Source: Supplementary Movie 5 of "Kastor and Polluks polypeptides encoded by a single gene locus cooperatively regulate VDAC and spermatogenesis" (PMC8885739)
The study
The authors study two small mouse polypeptides, Kastor and Polluks, made from one gene locus previously annotated as a long noncoding RNA, and the mitochondrial outer-membrane channel VDAC3. They compare sperm from wild-type mice and from mice lacking Kastor, Polluks, both, or VDAC3. In sperm, the mitochondria are wrapped around the flagellum in the midpiece.

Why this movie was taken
It is one of five matching movies, one per genotype; this one shows mature spermatozoa from the cauda epididymis of VDAC3 knockout mice (made with CRISPR-Cas9). They were filmed through an Olympus BX-53 microscope with a high-speed camera at 200 frames per second. It is a single greyscale panel, with bright cells on a dark background; no fluorescent marker is described for these movies. No clock or scale bar is visible in the frames supplied, and the playback speed relative to real time is not stated.

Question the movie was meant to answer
How do spermatozoa lacking VDAC3 move, and how does the midpiece behave during movement?

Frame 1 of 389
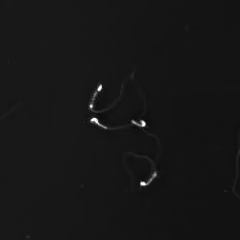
These are mouse spermatozoa, each a single propulsive machine: a compact hooked head, a midpiece in which mitochondria are wound around the axoneme and outer dense fibres, and a long, thin principal piece. Dynein motors slide the axonemal microtubules, and because the doublets are restrained, sliding becomes bends that normally begin near the head, involve the midpiece and travel tailward. The mitochondrial sheath must therefore flex with every beat. VDAC3 is a channel in the outer membrane of those mitochondria, so its loss could affect metabolite exchange, sheath organisation or, indirectly, the midpiece's ability to bend; the movie probes how these show up in movement.

At least four knockout cells have assembled a head, midpiece and full-length flagellum. Dense heads scatter most light, midpieces less, and principal pieces are faint. In the uppermost and lowermost cells the midpiece is nearly straight while the tail beyond it curves strongly, and the uppermost bends sharply just past the midpiece end. A bright spot there may be a retained cytoplasmic droplet or light scattered by the bend. This could reflect a stiff midpiece, but one beat phase cannot separate rigidity from a passing straight posture, nor show whether these cells are swimming.

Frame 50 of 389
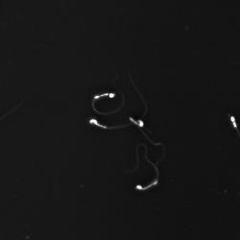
The lowest VDAC3-lacking sperm is actively beating: its principal piece opens into a shallow arc, curves more tightly, then forms a narrow loop farther along, as expected if dynein-driven bends travel tailward. ATP therefore reaches its axoneme, perhaps largely from principal-piece glycolysis, though the movie cannot identify the source. Most of its midpiece pivots like a rod through these phases, flexing mainly near the neck and where the principal piece begins. This weakens the passing-posture explanation and favours limited midpiece bending, without showing whether VDAC3 loss causes it.

The uppermost cell instead slowly swings its head and midpiece round by about 50 degrees as its tail curls, with only a slight midpiece bow. A bright spot persists at the tail end of both midpieces as the bends change, making retained droplets likelier than bend scatter alone. Neither cell travels far. The hooked-head cell to their left barely moves. Its hairpin-folded neighbour beats too: a bend grows and tightens partway along its tail, yet the folded front only pivots slightly, so the fold probably spoils its thrust. Another sperm enters from the right.

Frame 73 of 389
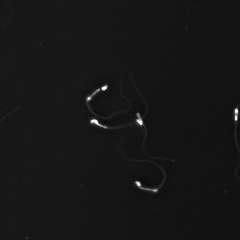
The lowest VDAC3-lacking sperm completes the delivery of one bend and builds another: the narrow loop in its principal piece moves toward the tip, shrinks to a terminal hook and unwinds, while a broad bend grows just beyond the midpiece. This ordered replacement supports travelling dynein-driven waves. As the new bend grows, its midpiece swings to a new tilt yet stays nearly straight, with curvature confined to the neck end. The uppermost cell does likewise, pausing, then swinging its straight midpiece as its coil opens and a reverse bend forms distally. Two cells in different phases now show the same rod-like behaviour, though only comparison with wild type can link it to VDAC3.

The hairpin-folded cell delivers its bend toward the tip: its tail straightens, then bends into an S while the folded front swivels, so its axoneme propagates waves without carrying it forward. The hooked-head neighbour's flagellum holds one fixed curve, suggesting it is inactive or stuck. The sperm at the edge turns and advances slightly.

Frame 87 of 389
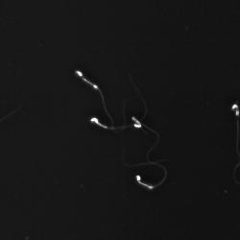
The uppermost VDAC3-lacking sperm reverses its beat: the bend beyond its midpiece moves down the principal piece and an opposite bend replaces it. Dynein activity has presumably switched to the opposing doublets. The sperm first holds its curled pose, then swings its head and midpiece rapidly through roughly a right angle before slowing. Throughout, its midpiece stays almost straight, even as curvature at the principal-piece junction changes sign. That strengthens the case for limited midpiece bending, because a passing straight posture should not survive a full reversal. The head briefly defocuses, so some movement may be out of plane.

The lowest sperm is in a slower phase, holding its broad bend while its straight midpiece tilts and its neck stays sharply angled. The hairpin-folded cell grows a new bend near its fold, which opens to view by rotation or partial unfolding. The edge sperm now shows a hooked front, probably as rolling brings a bend at its front end into view. The hooked-head neighbour's flagellum remains still.

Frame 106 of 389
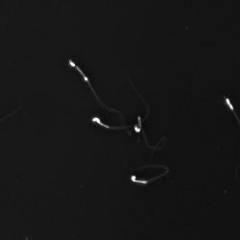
The uppermost VDAC3-lacking sperm now converts bending into a short head-first advance. Its curved principal piece unwinds until head, midpiece and proximal tail form nearly one line, and the cell moves forward by roughly half a midpiece length. Paired bends then appear quickly, well down the principal piece. Dynein-driven sliding probably forms them, although contact with the flagellum it crosses could help it buckle. A straight midpiece says little about stiffness in this extended phase.

The lowest sperm is more telling: its broad bend sharpens and moves away from the midpiece, while the midpiece tilts without visibly curving. The hairpin-folded sperm also propagates waves: a new bend grows near the fold as the earlier one tightens into a narrow loop, and its folded front end swivels instead of advancing. Its hooked-head neighbour only shifts slightly, apparently passively.

The edge sperm moves forward as its hooked front narrows to a rod, as expected if a front bent in one plane rolls until seen edge-on.

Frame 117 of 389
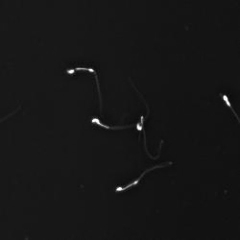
The lowest VDAC3-lacking sperm now turns a travelling bend into thrust. Its narrowing fold moves toward the tip while the proximal tail extends, and head and midpiece advance by about two-thirds of a midpiece length. The sharp neck angle opens until head and midpiece nearly align, then a small new bend starts just beyond the midpiece. The midpiece tilts but remains almost straight, so it mainly follows bending on either side of it.

The uppermost sperm begins a new bend: its midpiece swings from alignment with the tail to roughly a right angle, hinging sharply at the principal-piece junction. The midpiece also arches gently, by about 20 degrees and in the opposite sense to its bow in the earlier curled pose, so it can flex both ways but only a little. Its earlier paired bends shift tailward, favouring dynein-driven propagation over contact buckling alone, though the distal tail fades, probably out of focus.

The hairpin-folded sperm's bend also moves tailward and leaves a broad J, with little net movement. Its hooked-head neighbour remains almost still, while the edge sperm creeps forward.

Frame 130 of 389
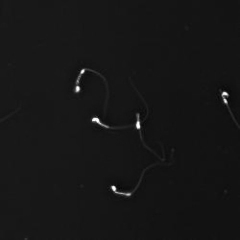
The lowest VDAC3-lacking sperm begins the next beat with bends on both sides of its midpiece. Its head tips at the neck and its principal piece turns at the junction, both in the same direction, while the midpiece tilts yet stays straight between them. If the midpiece were as flexible as its surroundings, it should share this curvature, so this is strong evidence for local stiffness, though not for its cause. Farther along, a reverse bend develops and the earlier terminal hook unwinds.

The uppermost sperm swings its head and midpiece inward, quickly and then more slowly, as curvature spreads from the sharp junction into a broad arch in the principal piece. Its midpiece keeps a slight bow, again suggesting limited flexibility.

The hairpin-folded sperm sends its J-bend tailward, where it tightens; contact with the lowest sperm's tail may contribute. Its hooked-head neighbour stays still. The edge sperm quickly shows its hook again after the rod-like view, further supporting rolling, with little advance.

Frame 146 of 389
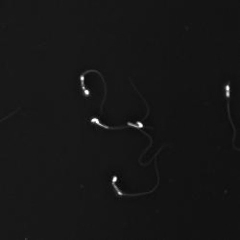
The lowest VDAC3-lacking sperm moves its bend down the principal piece: the curvature that sat at the midpiece end passes well along the tail and broadens into a deep arc. Its midpiece swings through roughly 45 degrees yet stays straight, as the neck partly opens. The wave thus turns the midpiece as a lever, with more rotation than forward progress.

The uppermost sperm keeps curling inward. Its sharp junction softens into a rounded principal-piece arch, and its midpiece flexes only slightly, mostly toward the neck. The midpiece also looks shorter, probably from tilting out of plane.

The hairpin-folded sperm beats most vigorously. Its earlier bend reaches the tip as a new one deepens into a U, followed by an opposite bend, while the front end swivels and reveals the head hook. Propagation is intact, but the fold misdirects thrust. Its hooked-head neighbour remains still. The edge sperm rolls to the rod view and advances as waves show along its tail.

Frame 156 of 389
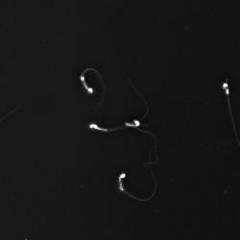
The lowest VDAC3-lacking sperm gathers its broad principal-piece arc into a deeper U, and this again turns the front end more than it drives the cell forward. Its midpiece swings quickly toward the tail, then nearly stops. Head and midpiece rotate together with the neck still bent, while the midpiece shaft shows little curvature, adding to the evidence for local stiffness. The stripes along it are too near the image's resolution to read as mitochondrial structure. The uppermost sperm curls slightly tighter, keeping the same gentle midpiece bow.

The hairpin-folded cell's tail carries its U-bend to a small terminal loop as a sharper bend forms nearer the front. The hooked-head cell now pivots by about 10–15 degrees and is displaced sideways by roughly a fifth of a midpiece length. Its own tail keeps its curve, and the uppermost sperm's tail reaches its head as the shift happens, so it is probably pushed by that tail or dragged by its folded neighbour. It does not appear to beat. The edge sperm shows its hooked front again as its visible tail straightens, consistent with continued rolling.

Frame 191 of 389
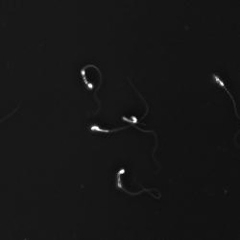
The lowest VDAC3-lacking sperm carries its U-bend tailward until it becomes a narrow distal loop, so dynein-driven propagation remains intact. As the U tightens, its midpiece swings toward the tail; as the loop moves outward, the midpiece swings back and the front advances by about a third of a midpiece length. Through both strokes the neck stays bent and the midpiece nearly straight, so it again acts as a lever.

The uppermost sperm keeps its proximal arch and slightly bowed midpiece while reversing bends form farther down its tail. The distal axoneme is probably active while the proximal bend is held, giving little progress.

In the entangled pair, the active tail sends a bend to its tip as the folded front tilts with its base. The hooked-head cell's shaft runs smoothly beneath the fold into the motionless tail, so the beating tail belongs to the folded cell. The edge sperm turns, advances and rolls to its rod view.

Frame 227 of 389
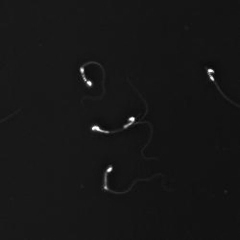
The lowest VDAC3-lacking sperm finishes another bend and gains thrust, but its sharp junction misdirects it. As the distal loop unwinds at the tip and the tail extends, the front moves by roughly 60% of a midpiece length, almost wholly sideways to the midpiece. The proximal tail keeps a shallow arc and probably pushes almost at right angles to this straight segment, which rocks back and forth without visibly curving. Stiffness here may therefore cost direction, although VDAC3's role still needs the wild-type comparison.

The uppermost sperm keeps its proximal arch and slight midpiece bow while its distal tail sweeps and forms new bends, so wave activity still yields little progress.

In the entangled pair, one bend reaches the active tail's tip and another grows near its base. The folded front rotates roughly 50 degrees in step with that base, strengthening its link to this tail; the hooked-head cell stays still.

The edge sperm advances, rolls to show its hooked front and reverses its tail curvature.

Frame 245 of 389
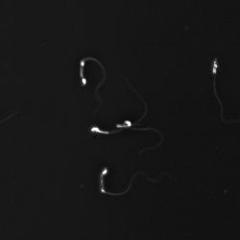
The uppermost VDAC3-lacking sperm runs two activities on one flagellum: it holds its proximal arch while its distal tail beats rhythmically. Its distal bends reach the tip and are replaced, with a similar sideways curl returning after about 12 movie frames. Every fifth frame repeats the one before, so a cycle spans about ten distinct images, or roughly 20 beats per second if each is one camera frame. Dynein switching there is evidently cyclic, while proximal doublet sliding is probably held biased to one side. Its midpiece swings outward by about 20 degrees and its bow lessens slightly, again suggesting limited flexibility, although rolling could hide curvature.

The lowest sperm behaves similarly: its proximal arc persists while small alternating bends form and grow farther along the tail. Its front shifts only about a quarter of a midpiece length, with the midpiece straight and barely rotating.

In the entangled pair, the active tail's U-bend moves outward as its terminal hook unwinds, and the folded front tilts with the tail base. Its hooked-head neighbour stays still. The edge sperm turns, rolls to its rod view and advances as a sharp bend forms along its tail.

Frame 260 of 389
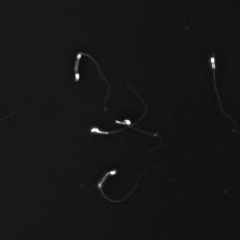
The lowest VDAC3-lacking sperm builds its held proximal arc into a deep U, so principal-piece bending again turns its front end. Head and midpiece rotate together by about 35–40 degrees, mostly in one quick swing followed by near-stillness. The midpiece curves slightly at its neck end, but its shaft stays nearly straight between the bent neck and U-shaped tail, again favouring limited flexibility.

The uppermost sperm opens its proximal arch while a distal bend runs out to the tip. Its front shifts sideways and backward relative to its head by about a third of a midpiece length, so the sharp junction still misdirects thrust. Its nearly straight midpiece tilts only slightly.

In the entangled pair, the active tail extends at its base as its bend sharpens farther out. A bright spot grows there, probably where the tail turns out of plane. The folded front tilts with this base, while the hooked-head cell stays still. The edge sperm advances in rod view as its sharp bend moves tailward.

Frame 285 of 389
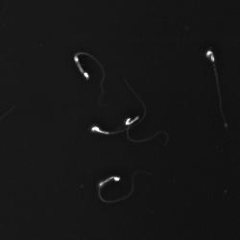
The folded VDAC3-lacking sperm turns its beat into rotation. As its tail builds a new U-bend near the base, that base turns by roughly 60–70 degrees while the free end of the folded front swings through about 150 degrees, fastest early and then slowing. The front narrows to a rod midway and opens into a V, so rolling probably adds to the swing. The bright spot at the tail's sharp bend vanishes as that bend moves on, supporting an out-of-plane turn rather than a fixed structure. Its hooked-head neighbour stays still.

The uppermost sperm rebuilds its proximal arch, turning head and midpiece inward by about 35 degrees, mainly late, while bends keep running along its distal tail. The lowest sperm deepens its U and forms a reverse bend beyond it, turning its midpiece by about 25 degrees. In both, the midpiece shaft stays nearly straight, and neither cell gains much ground.

The edge sperm advances slightly and shows its hook again as its visible tail straightens.

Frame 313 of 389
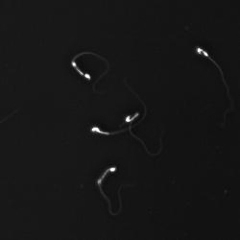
The lowest VDAC3-lacking sperm holds a deep U and then releases it. Head and midpiece barely move at first. Then the U tightens and runs tailward as a narrow loop, probably as proximal dynein activity changes sides, and the midpiece swings about 25–30 degrees. The junction stays almost in place, so the head sweeps sideways instead of advancing; the midpiece curves only toward its neck end.

The uppermost sperm slowly winds inward by about 15–20 degrees while bends continue along its distal tail, and its midpiece again only bows slightly.

The folded sperm's U-bend deepens, then moves outward as its base straightens. Its front rocks by about 20–25 degrees and returns with this cycle, while the hooked-head cell stays still.

The edge sperm turns and advances by over 40% of a midpiece length behind a travelling wave. Its bright front shows two lobes and is only about half as long as another cell's head and midpiece together, so its hooked front is probably head and midpiece folded together rather than a bare head hook.

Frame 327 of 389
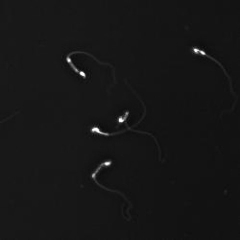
The lowest VDAC3-lacking sperm delivers its bend to the tip and turns it into displacement rather than rotation. The narrow loop shrinks to a hook, the tail extends, and the front shifts by nearly 40% of a midpiece length, mostly at right angles to the midpiece. The midpiece tilts only about 10 degrees before returning, straight apart from its neck end, so thrust is again misdirected by the sharp junction. A proximal arc remains, and small paired bends then appear quickly near the tip, suggesting that dynein switching has resumed distally.

The uppermost sperm does much the same: its distal bend runs out, its arch extends, and its front moves by over a quarter of a midpiece length, mostly backward relative to its head.

The folded sperm also gains ground this time. As its U-bend reaches the tip and unwinds, its front moves away from the tail by about a third of a midpiece length and rotates about 20 degrees. Its hooked-head neighbour stays still, so any coupling where their tails cross is loose. The edge sperm creeps forward.

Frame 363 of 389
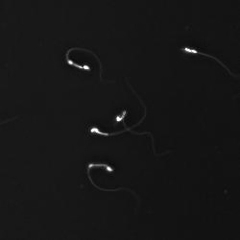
The lowest VDAC3-lacking sperm rebuilds its proximal bend, repeating the slow winding seen before its last two releases. As its principal-piece arc deepens into a U, head and midpiece rotate together by about 45–50 degrees, with a brief pause midway. The junction swings one way and the head the other, so the front turns with little progress. The distal hook unwinds early, and smaller waves follow. One side's dynein activity probably dominates proximally for long periods while the distal axoneme switches faster. The midpiece curves only toward the neck.

The uppermost sperm winds similarly: it first holds its pose, then turns its front inward by about 30 degrees as its arch tightens. Bends keep running distally, and its midpiece shaft stays nearly straight.

The folded sperm replaces its tail arc with alternating bends. Its front rocks by roughly 20–25 degrees and returns, while its hooked-head neighbour stays still.

The edge sperm advances by about 40% of a midpiece length in rod view. Its short front still favours head and midpiece folded together.

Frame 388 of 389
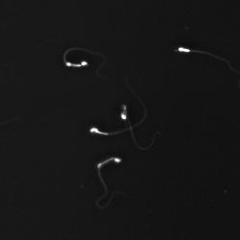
The lowest VDAC3-lacking sperm completes another wind-and-release cycle. Its U-bend first tightens slowly, tipping the midpiece about 15–20 degrees toward the tail; the bend then runs tailward as a distal loop and the midpiece swings back by about 45 degrees, fastest at the end. The front gains nearly half a midpiece length, this time largely head-first, so release does not always misdirect thrust. The bend stays hinged at the junction and the midpiece curves only near its neck. Proximal dynein probably switches sides late, then quickly.

The uppermost sperm winds inward by about 20 degrees, its midpiece faintly bowed, while distal bends keep recurring.

The folded sperm's base straightens as a U-bend forms beyond it, turning its front about 40 degrees. Its hooked-head neighbour stays still, and the edge sperm advances by about a third of a midpiece length.

Across the movie, these knockout axonemes propagate waves, but along their length two midpieces seldom turn through much more than 20 degrees. In the matching wild-type movie, midpieces often curve beyond 25 degrees and can reach about 60. Stiffness therefore goes with VDAC3 loss here, though two cells from one movie cannot prove the cause.

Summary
These VDAC3-lacking spermatozoa drive their flagella with dynein, sliding microtubule doublets to make bends that travel toward the tail tip. Labels are movie frames; every fifth repeats the one before, and playback speed is unknown. The axoneme is powered in at least four cells: bends repeatedly reach the tip in the lowest sperm (73, 191, 327), the uppermost reverses its proximal bend (87), and the folded and edge cells also propagate waves. The hooked-head cell's flagellum never visibly beats, so it is inactive or stuck; its one clear shift (around 150) is probably passive.

In the uppermost and lowermost cells, the midpiece acts mainly as a lever hinged at the junction with the principal piece. The proximal tail winds slowly into an arc, rotating the front, then the bend runs tailward and moves the cell. That push is sometimes largely head-first (106, 117, 388) and sometimes sideways or backward (227, 260, 327). The uppermost holds a proximal arc from about 146 and the lowest for long periods after 191, while smaller waves run distally. The edge sperm advances most steadily, moving about three midpiece lengths after 106.

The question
VDAC3-lacking sperm can generate and propagate flagellar waves, so the protein is not essential for a powered axoneme, but their midpieces bend little. In the two clearly visible cells the midpiece turns through only about 10–15 degrees along its length, and seldom much more than 20, through opposite and travelling tail bends; curvature concentrates at the neck and the principal-piece junction (87, 130, 191, 285, 388). The uppermost midpiece bows gently both ways (1, 117), so bending is limited rather than absent. In the matching wild-type movie, midpieces often form C or S shapes, exceeding 25 degrees in over a third of traced images and reaching about 60. The Kastor/Polluks double-knockout movie resembles this one. Midpiece stiffness therefore goes with VDAC3 loss, but from two cells in one movie, with some curvature possibly hidden by out-of-plane tilt. Poor progress is less certain: the few wild-type cells that could be followed did not clearly travel farther. Bright junction spots also occur on flexible wild-type midpieces, so such spots, perhaps retained droplets, do not by themselves explain the stiffness.

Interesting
First, the proximal tail holds a one-sided arc while the distal tail beats (245–285, 363). Dynein switching may be regulated separately along the flagellum, perhaps by calcium or by resistance from a stiff midpiece. I am confident of the pattern, not the cause; curvature kymographs across genotypes, with calcium imaging, would test it.

Second, two cells keep folded front ends: the hairpin cell and probably the edge sperm, which still advances (313–388). The folds could be assembly defects or osmotic or handling damage. I am moderately sure of the folds and unsure of their origin; count them blind by genotype and osmolality, and locate them by electron microscopy of the neck, midpiece and annulus.

Third, the stiffness recalls mice lacking sperm calcineurin or SPATA33, whose midpieces are inflexible; SPATA33 tethers calcineurin to mitochondria and associates with VDAC2 (PMC8536318). VDAC3 loss might disturb that pathway or the mitochondrial sheath itself. Earlier VDAC3-deficient males were infertile with disorganised sperm tails, a defect thought to develop between testis and epididymis (PMC8784847), so an axonemal or outer-dense-fibre fault also fits. This is a guess; calcineurin localisation, electron microscopy and bending stiffness in demembranated sperm would separate these.

